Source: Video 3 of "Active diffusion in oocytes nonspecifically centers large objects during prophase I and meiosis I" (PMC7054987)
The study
Earlier work showed that the position of the nucleus in mouse oocytes depends on cytoplasmic actin filaments and moving actin-positive vesicles. The authors combine 3D simulations with injection of inert objects to ask how the active cytoplasm acts on objects that are not nuclei.

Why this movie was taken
It follows one passive object over many hours. The oocyte, from an OF1 mouse, is kept arrested in prophase I with milrinone at 37°C. An inert oil droplet (Fluorinert FC-70, 1.9 times the density of water) was injected at the cell periphery; it is the large, thin-rimmed circle at lower right in the first frame. The highly refringent round object in the first frame is the nucleolus, inside the nucleus. Single panel, transmitted light, grey scale, no fluorescent marker. One frame every 20 min; the printed clock runs from 00:00 to 18:20 h (the caption says 16 h). Scale bar 10 µm.

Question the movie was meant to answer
Does the position of an inert droplet in the oocyte change over time, and if so, how?

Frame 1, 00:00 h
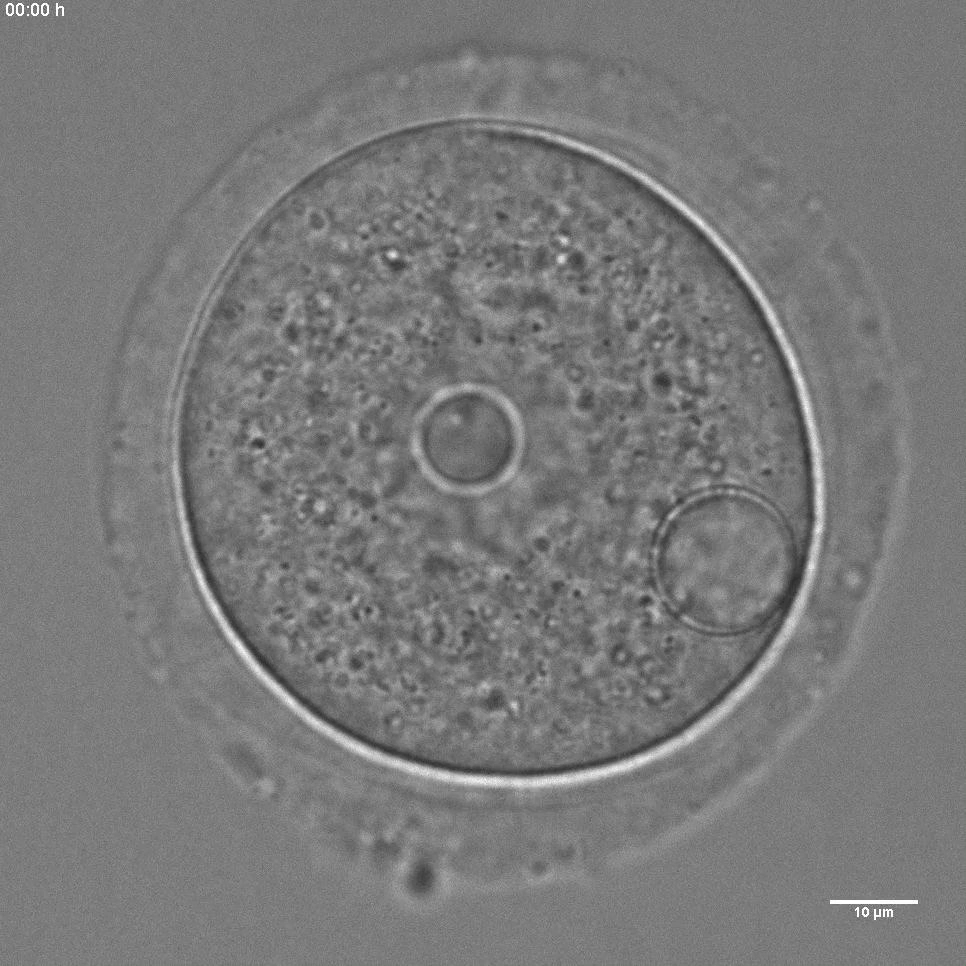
This is a fully grown mouse oocyte about 73 µm across, enclosed by the zona pellucida and held in prophase I. Milrinone blocks the phosphodiesterase PDE3A, so cAMP stays high, CDK1 is kept in check and the nucleus does not break down. The arrest is intact here: the large, refringent nucleolus persists, surrounded by a smoother, granule-poor area near the cell centre that is probably the nucleoplasm, although the nuclear envelope is hard to trace.

Earlier work showed that formin-2 nucleates a cytoplasmic actin mesh, and that myosin-Vb-driven, actin-positive vesicles stir it. Activity graded from the cortex inward was proposed to push an off-centre nucleus toward the middle. None of this machinery is labelled here; the visible granules are organelles and vesicles of unknown identity.

The oil droplet, about 17 µm wide, tests whether such forces need anything nuclear. It has no envelope, no dedicated cytoskeletal linkers and no signalling of its own, so lasting directed motion would point to non-specific forces from the cytoplasm. Now it lies against the cortex, its centre roughly 29 µm from the cell centre, round and with no obvious dent in the cell surface. One frame cannot show whether it is moving, anchored or settling under its own weight.

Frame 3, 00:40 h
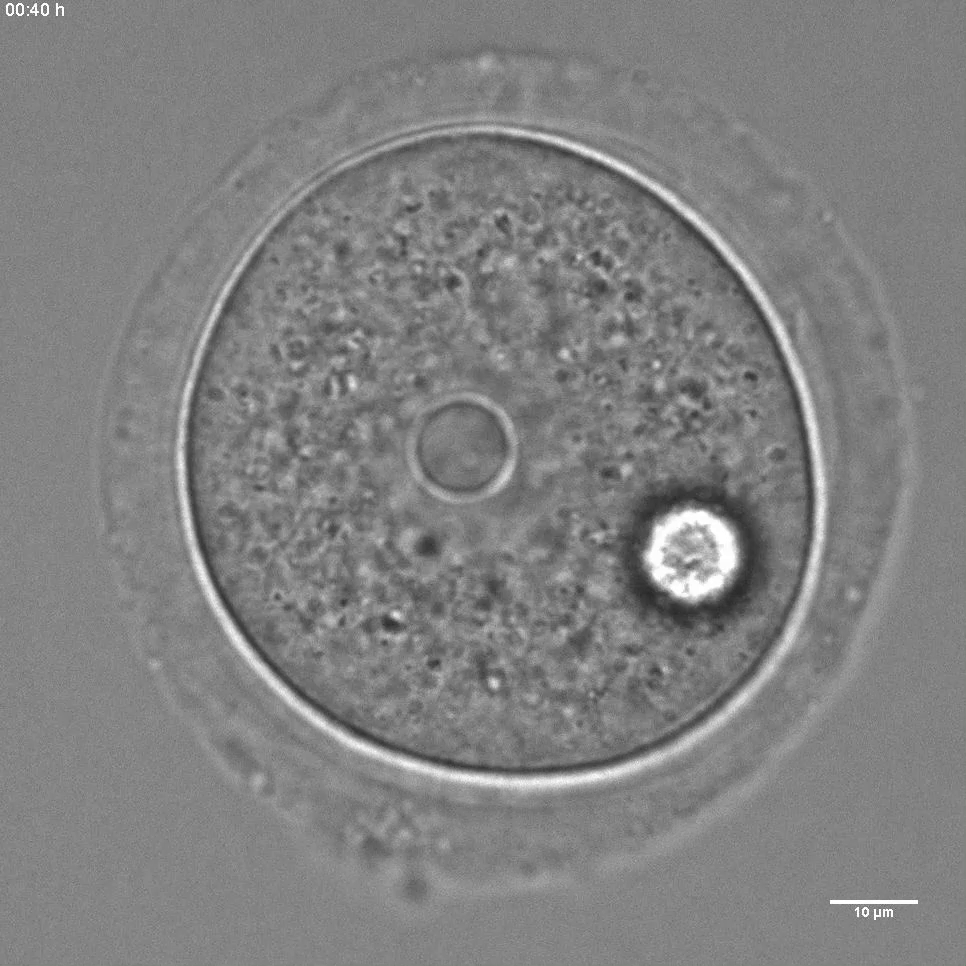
The droplet has left its position against the cortex. Its centre moved from about 29 to 25 µm from the cell centre in projection, at roughly 2 µm per 20 min across both intervals. Its bright centre and dark surround show defocus, so its apparent size is unreliable. Because the cell edge and nucleolus stay fairly sharp, the droplet probably also moved along the optical axis, in a direction the image does not give.

This fits a push from active cytoplasm, but sinking could look similar: a dense droplet sliding down the curved cortex would leave the focal plane and approach the centre in projection without getting closer to it in 3D.

The cytoplasm is clearly being remixed, since the granules are rearranged in each frame, although actin's part in this is unseen. The nucleolus shifts about 2 µm and largely returns, which looks like fluctuation of the nucleus or of the nucleolus within it. Its persistence indicates that prophase arrest holds.

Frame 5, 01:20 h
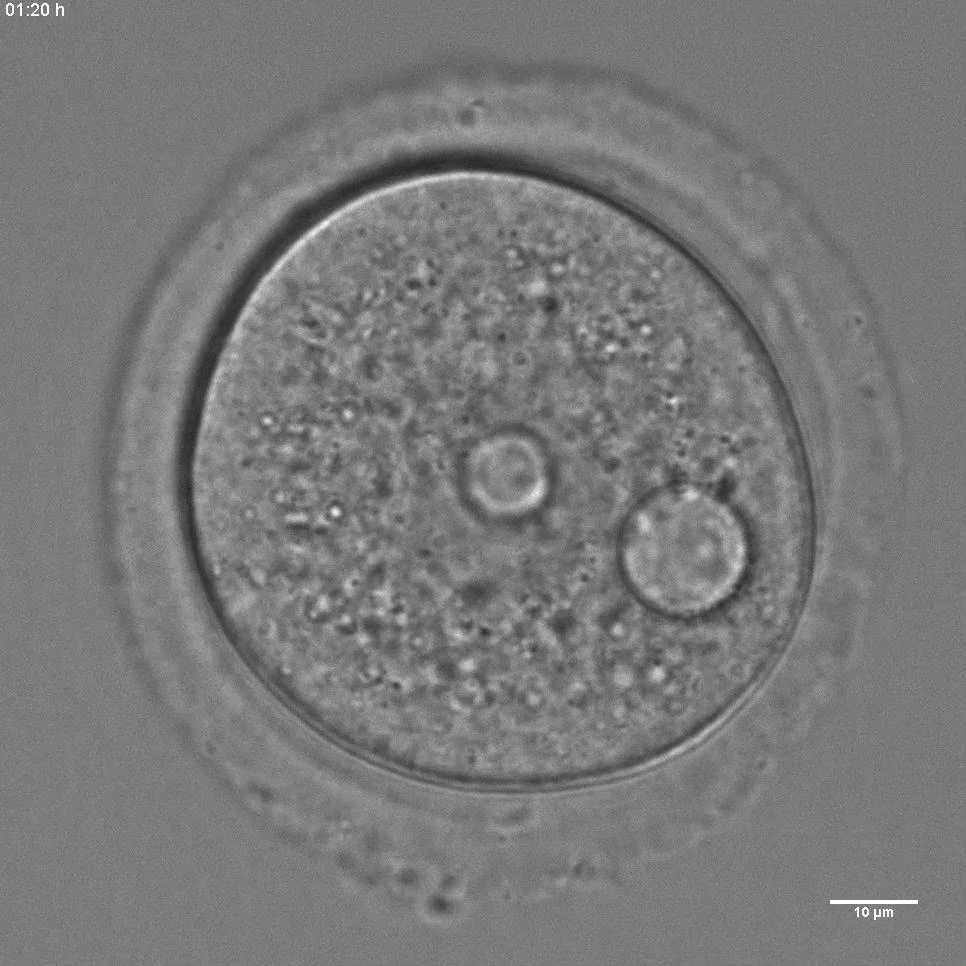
The droplet's distance from the cell centre now changes mainly because the oocyte moves, not because the droplet is visibly pushed. The distance goes from about 24 µm to 26 µm, then to about 23 µm. At 01:00 h the cell and its zona shift together by about 4 µm and by 01:20 h they shift back by about 6 µm, while the droplet moves less than 1 µm in the field each time. A dense droplet staying low while the oocyte rolls over it would look like this, so neither the apparent retreat nor the inward gain is good evidence for jitter from cytoplasmic pushes.

The focal plane also changed by 01:20 h: the zona shows a different pattern and the nucleolus turns from dark-centred to light-centred just as the droplet comes into focus. The droplet was therefore at a different depth from the plane first imaged, having left it on one side. In focus, it is round, about 14 µm wide, and separated from the cortex by granular cytoplasm, so in projection nothing appears to tether it to the cell edge.

The nucleolus moves about 3 µm toward the cell centre by 01:00 h and remains near it. Either the nucleus is being repositioned, the nucleolus is shifting inside it, or the oocyte is rolling; without a clear envelope these cannot be separated. Prophase arrest holds.

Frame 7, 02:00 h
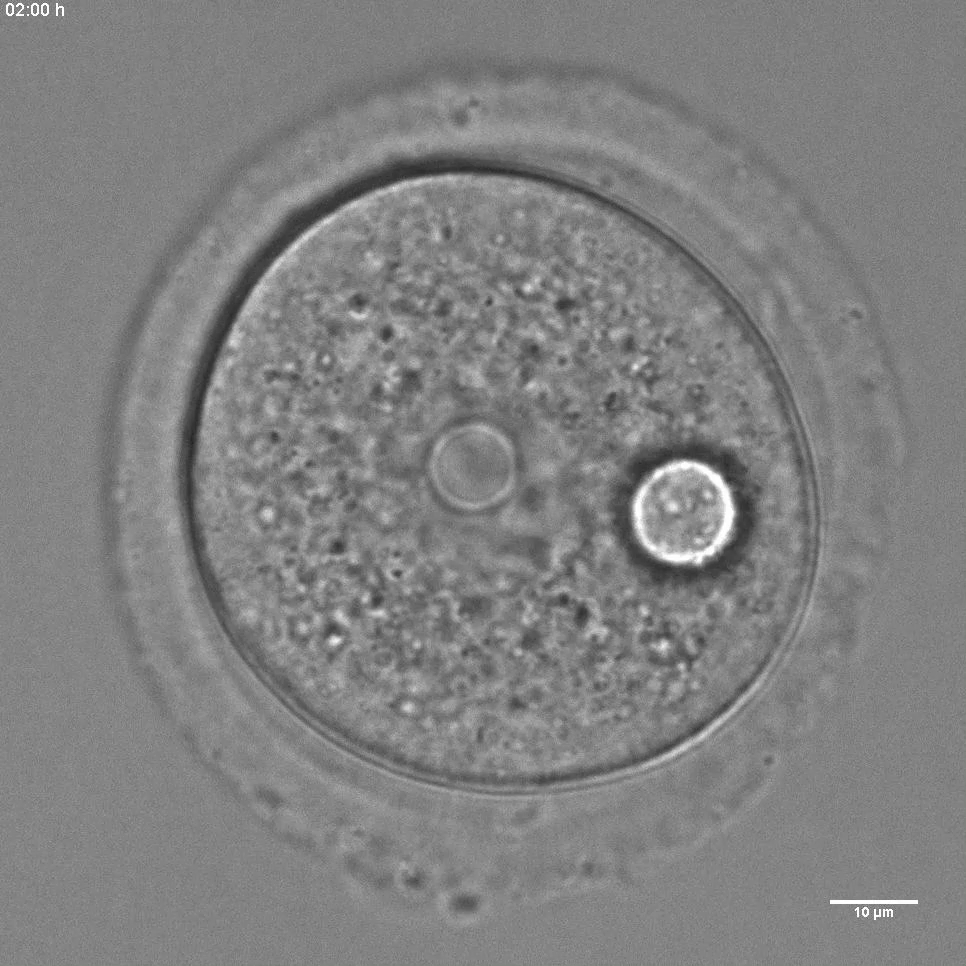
The droplet now travels mostly sideways around the cell rather than inward. It shifts about 2.3 µm in each 20 min interval, in nearly the same direction, yet its centre only goes from about 23 to 21.5 µm from the cell centre, with no inward gain in the second step. The cell outline stays put meanwhile, so this is the droplet's own movement. Sinking down a curved cortex should look mainly radial if the optical axis is vertical, so this sideways path makes sedimentation alone a poorer explanation. Pushes or local flow in the cytoplasm are more likely, although a slow turning of the cytoplasm is not excluded because the granules are too remixed to trace.

The droplet also leaves focus again, gaining a bright rim and seeming to shrink, while the cell edge keeps its contrast. It shows the same bright-cored kind of defocus as at 00:40 h, so it is probably moving along the optical axis to the same side as before. Repeated drift to one side is what settling of a dense object would give; whether that side is down is not shown.

The nucleolus does not stay central as it seemed to at 01:20 h: it moves about 4 µm, away from the droplet. It now lies to one side of the smooth, granule-poor area, which suggests movement within the nucleus, though nuclear motion may contribute. Prophase arrest holds.

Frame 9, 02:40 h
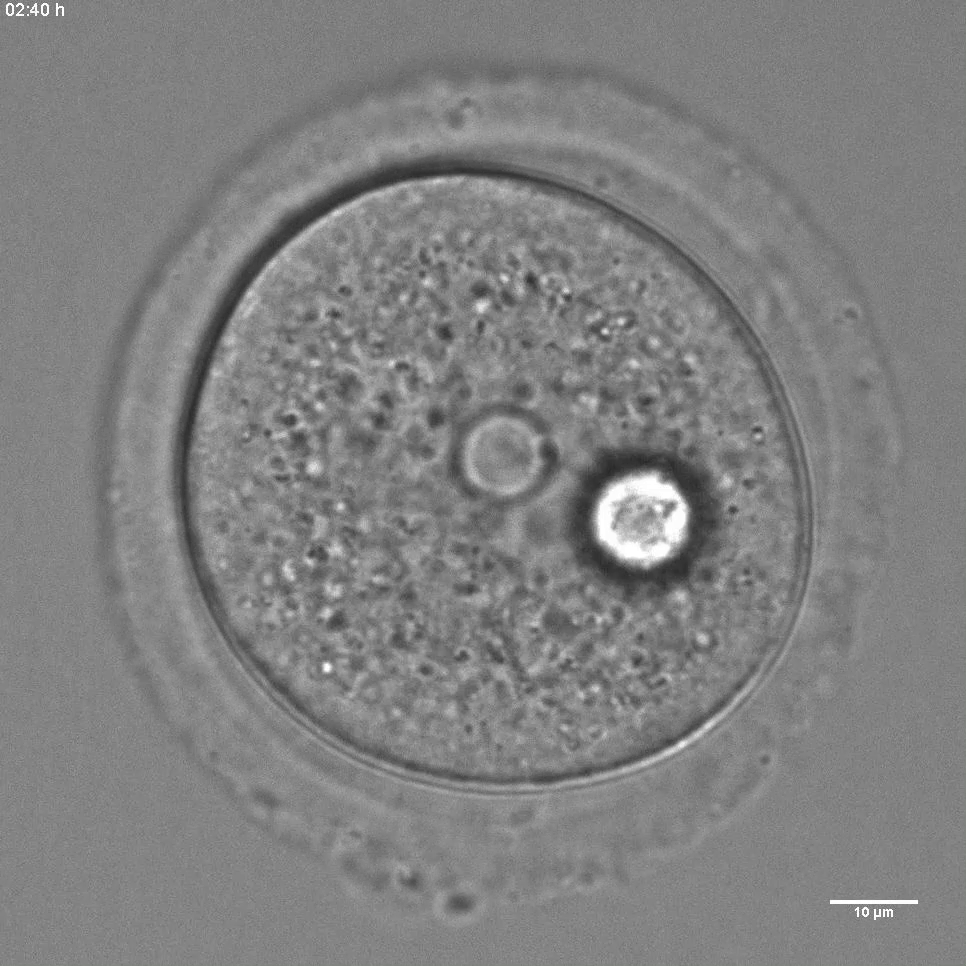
The droplet has turned inward again: its centre goes from about 21.5 to 20 to 17.5 µm from the cell centre, so the sideways run at 02:00 h was temporary. It has now covered roughly 40% of its starting distance in projection. A persistent inward trend with changes of heading fits many cytoplasmic pushes with a weak bias toward the centre, although one droplet cannot prove this.

The droplet is also moving steadily out of the focal plane. Since 01:20 h its core has brightened and narrowed in nearly every frame, always in the same sense, while the cell edge has hardly changed. Its true outline is no longer seen: the bright disc, about 10 µm wide, is narrower than the 14 µm droplet. One-way movement in depth is what a sinking dense object would show, so the path is probably inward and along the optical axis together, and part of the inward shift may be a slide along the curved cell floor.

The nucleolus swings about 4 µm back toward the droplet, reversing its earlier shift, so the droplet is not visibly driving it away. Their centres are now about 17 µm apart; the droplet may be nearing the untraced nuclear envelope. A small dark body beside the nucleolus could be perinucleolar chromatin. Prophase arrest holds.

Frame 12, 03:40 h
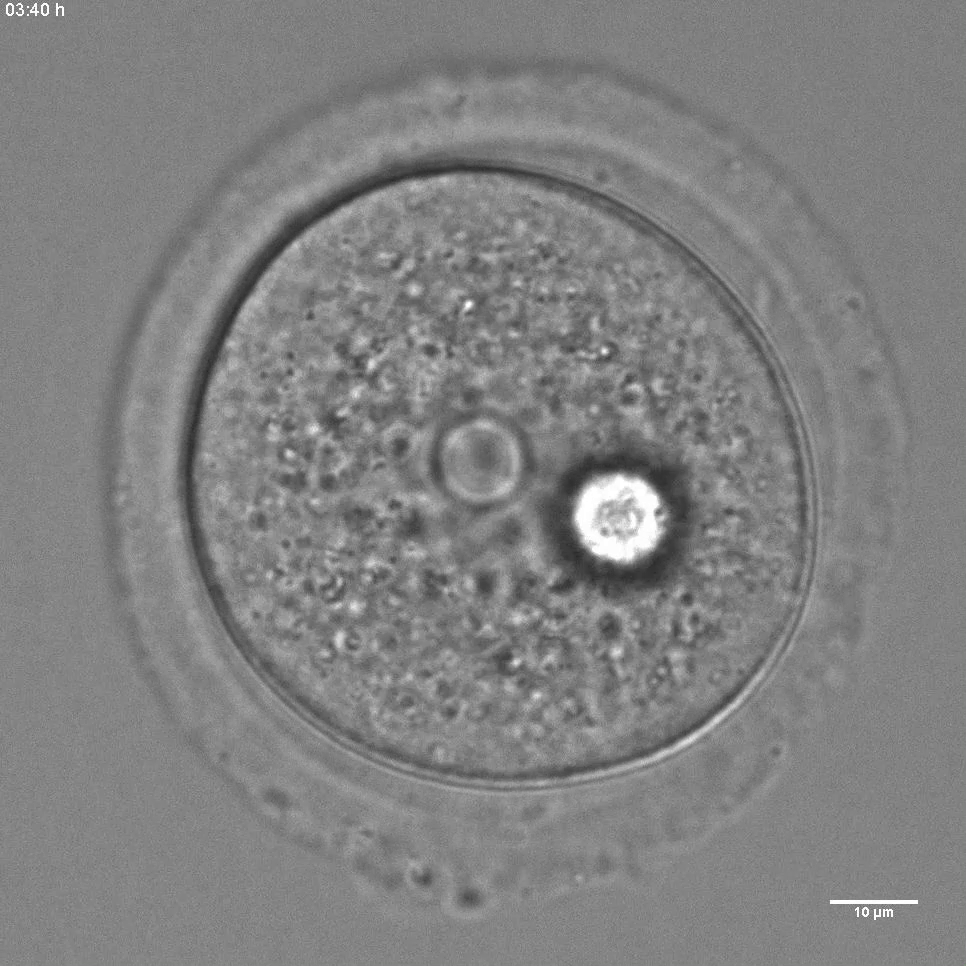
The droplet keeps working inward in projection, but unevenly: its centre goes from about 17 to 14 µm from the cell centre, now half its starting distance. Most of this gain comes in a single 20 min step of about 2 µm ending at 03:20 h; it then nearly stalls. A move-and-pause pattern fits fluctuating pushes from a cytoplasm whose granules are rearranged in every frame. Its defocus looks much the same, so depth, and therefore some sinking, remains unresolved.

The nucleolus shifts about 3 µm away before the droplet makes that step, then swings partly back as the droplet advances, so direct pushing by the droplet is unlikely to explain its motion. They end about 17 µm apart, as before. Since a nucleus of this stage is typically 25–30 µm wide, the droplet probably lies beside the nucleus, or over or under its edge.

The dark body beside the nucleolus is not seen again, weakening my suggestion of chromatin. Prophase arrest holds.

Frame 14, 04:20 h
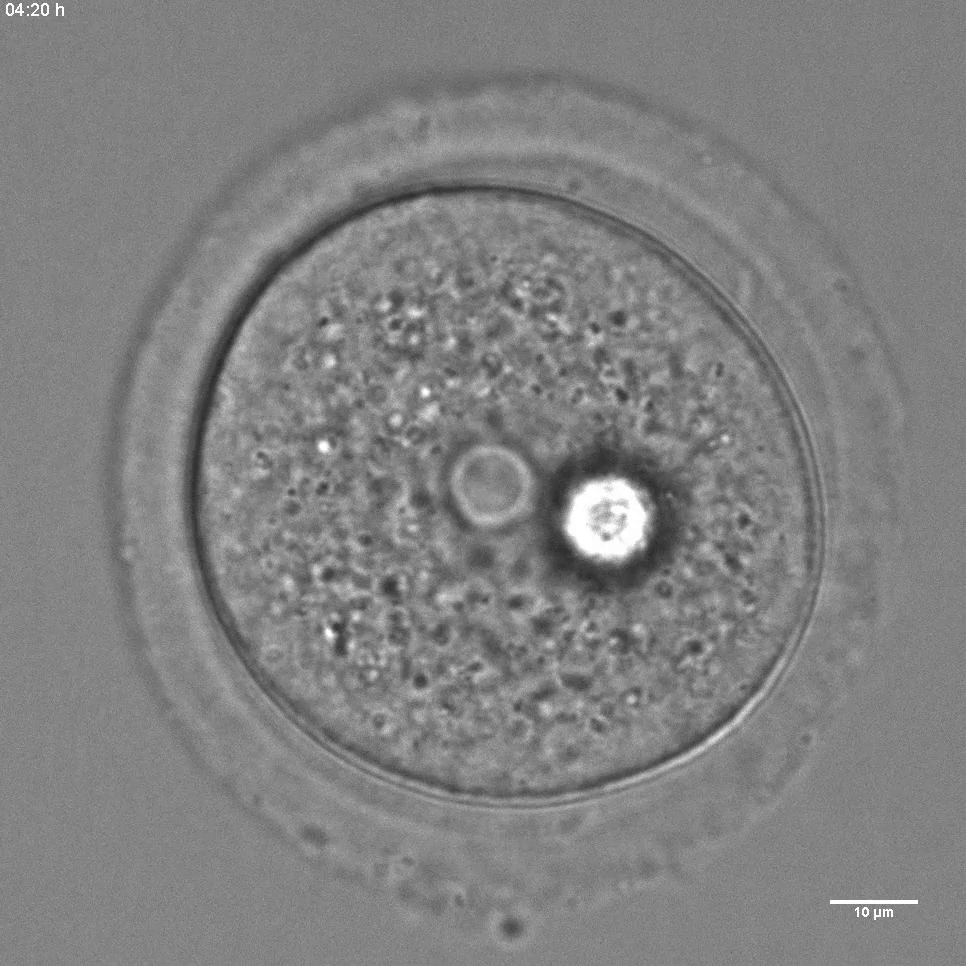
The droplet ends nearer the cell centre, but only the first of its two steps is clearly its own. By 04:00 h it moves about 2 µm relative to the cell outline, inward and sideways around the cell, bringing it from about 14.5 to 14 µm from the centre. By 04:20 h its position relative to the outline changes by about 3 µm, mostly back the other way, to about 12.5 µm. In that interval the cell and zona shift by about 3–4 µm while the droplet moves less than 1 µm in the field. The apparent zigzag may therefore come from the oocyte rolling over a low-lying droplet rather than from a reversed cytoplasmic push. The near-stall at 03:40 h was only a pause, and a slow inward bias remains likely. The droplet's core goes on brightening, so it is probably still moving in depth.

The nucleolus shifts only about 1–2 µm per step relative to the outline and, unlike the droplet, is carried along when the oocyte moves. The gap between their centres shrinks from about 17 to 14 µm. At that spacing the droplet probably overlaps the nucleus in projection, lying over or under it, or it presses on the envelope near an off-centre nucleolus.

Dark bodies are again seen near the nucleolus; they could be chromatin or overlying granules. Prophase arrest holds.

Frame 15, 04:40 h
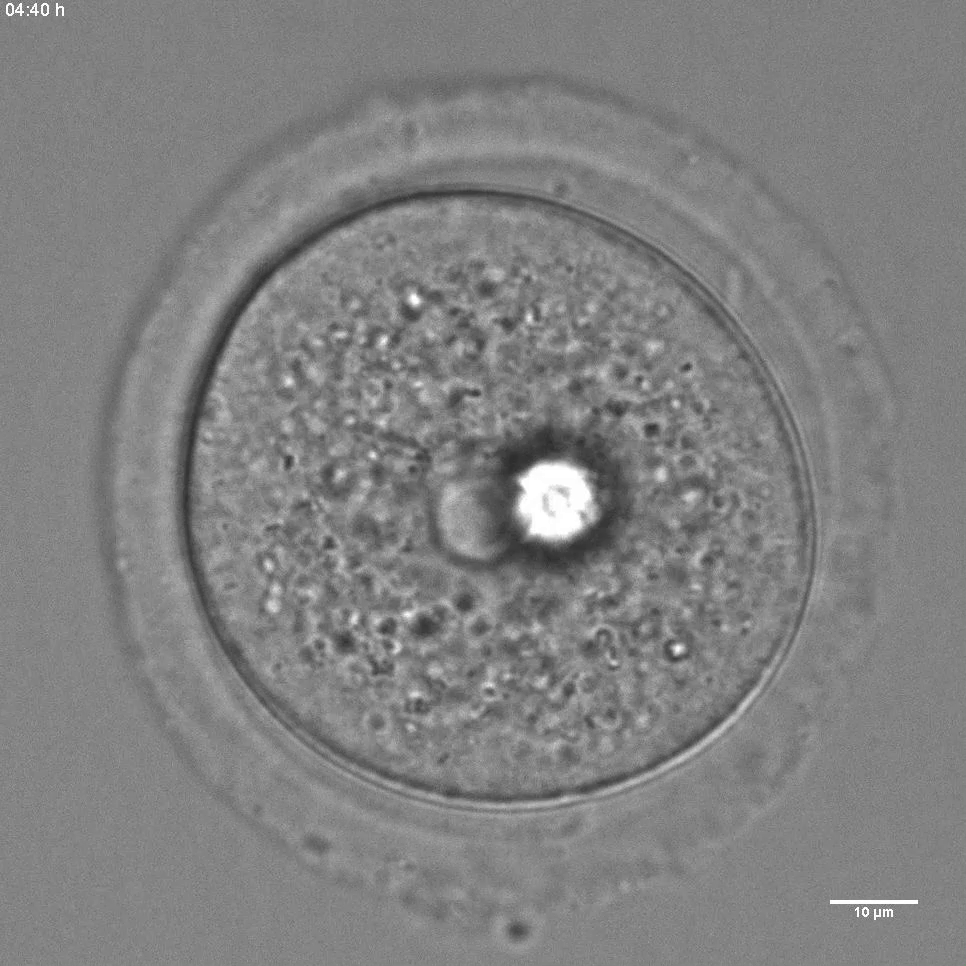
The droplet makes its largest inward jump so far, moving about 5 µm relative to the cell outline in 20 min, from about 11.5 to 6.5 µm from the cell centre. This is roughly four times the inward gain of each of the last two steps. A strong burst of cytoplasmic pushing or flow could cause this, as could the droplet slipping past the nucleus, and two frames cannot distinguish these.

The centres of the droplet and nucleolus are now only about 10 µm apart, less than the sum of their estimated radii. They must therefore overlap in projection, so the droplet probably lies over or under the nucleus rather than simply beside it; it may also dent the envelope, which remains untraced. The nucleolus shifts about 4 µm, mostly across the droplet's path, so simple head-on pushing is unlikely. Its flattened side is probably the droplet's optical shadow. Being near the centre in projection does not yet mean centred in depth. Prophase arrest holds.

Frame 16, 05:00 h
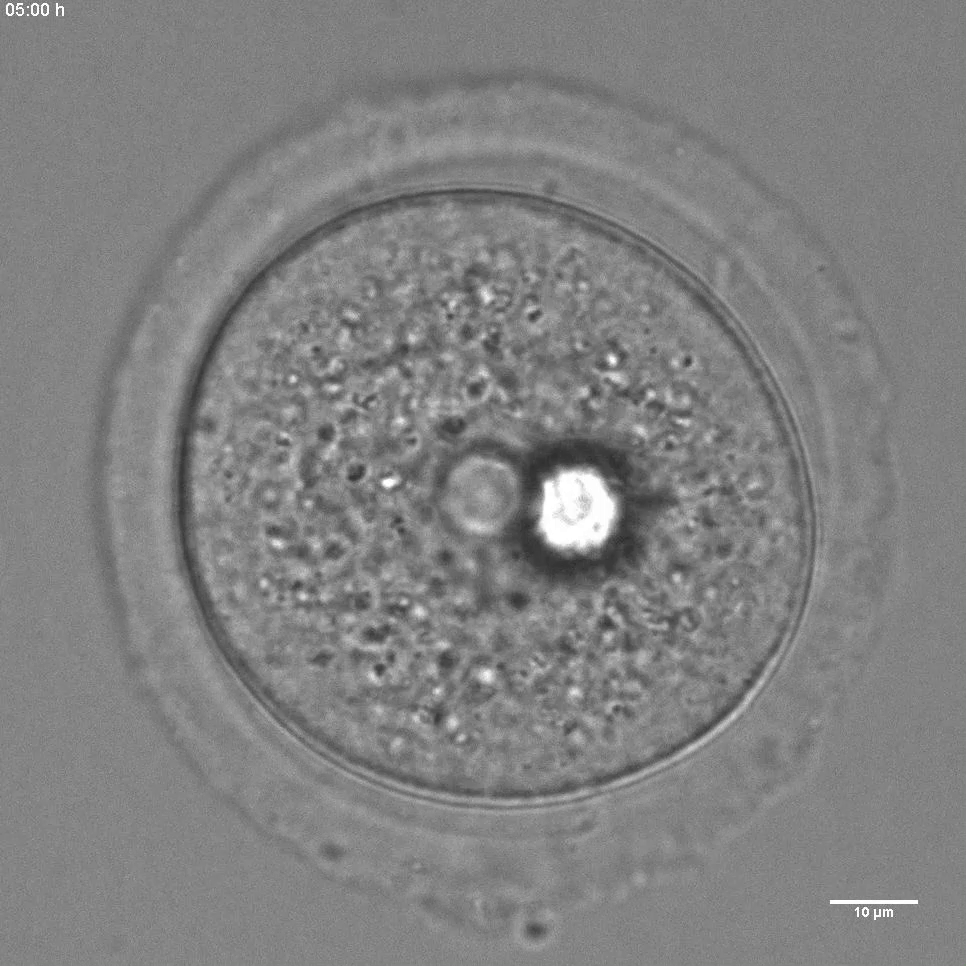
The droplet backs away from the cell centre, giving up roughly half of its 5 µm jump: its centre goes from about 6.5 to 9 µm away, measured against the cell outline. The earlier jump was therefore partly a fluctuation, and any inward bias still has to be judged over hours. Random cytoplasmic pushes could produce this rebound. Alternatively, the nucleus may already occupy the centre and shove the droplet aside. Gravity alone would not readily move a dense droplet outward again, although depth is still unknown and its optical halo remains strong.

The nucleolus shifts about 2.5 µm, again mostly across the line to the droplet, ending about 2 µm from the cell centre. It now looks fully round, which supports reading its earlier flat side as shadow rather than deformation. The two centres are about 11 µm apart, so droplet and nucleolus probably abut or slightly overlap in projection, with the droplet still over, under or indenting the nucleus. Prophase arrest holds.

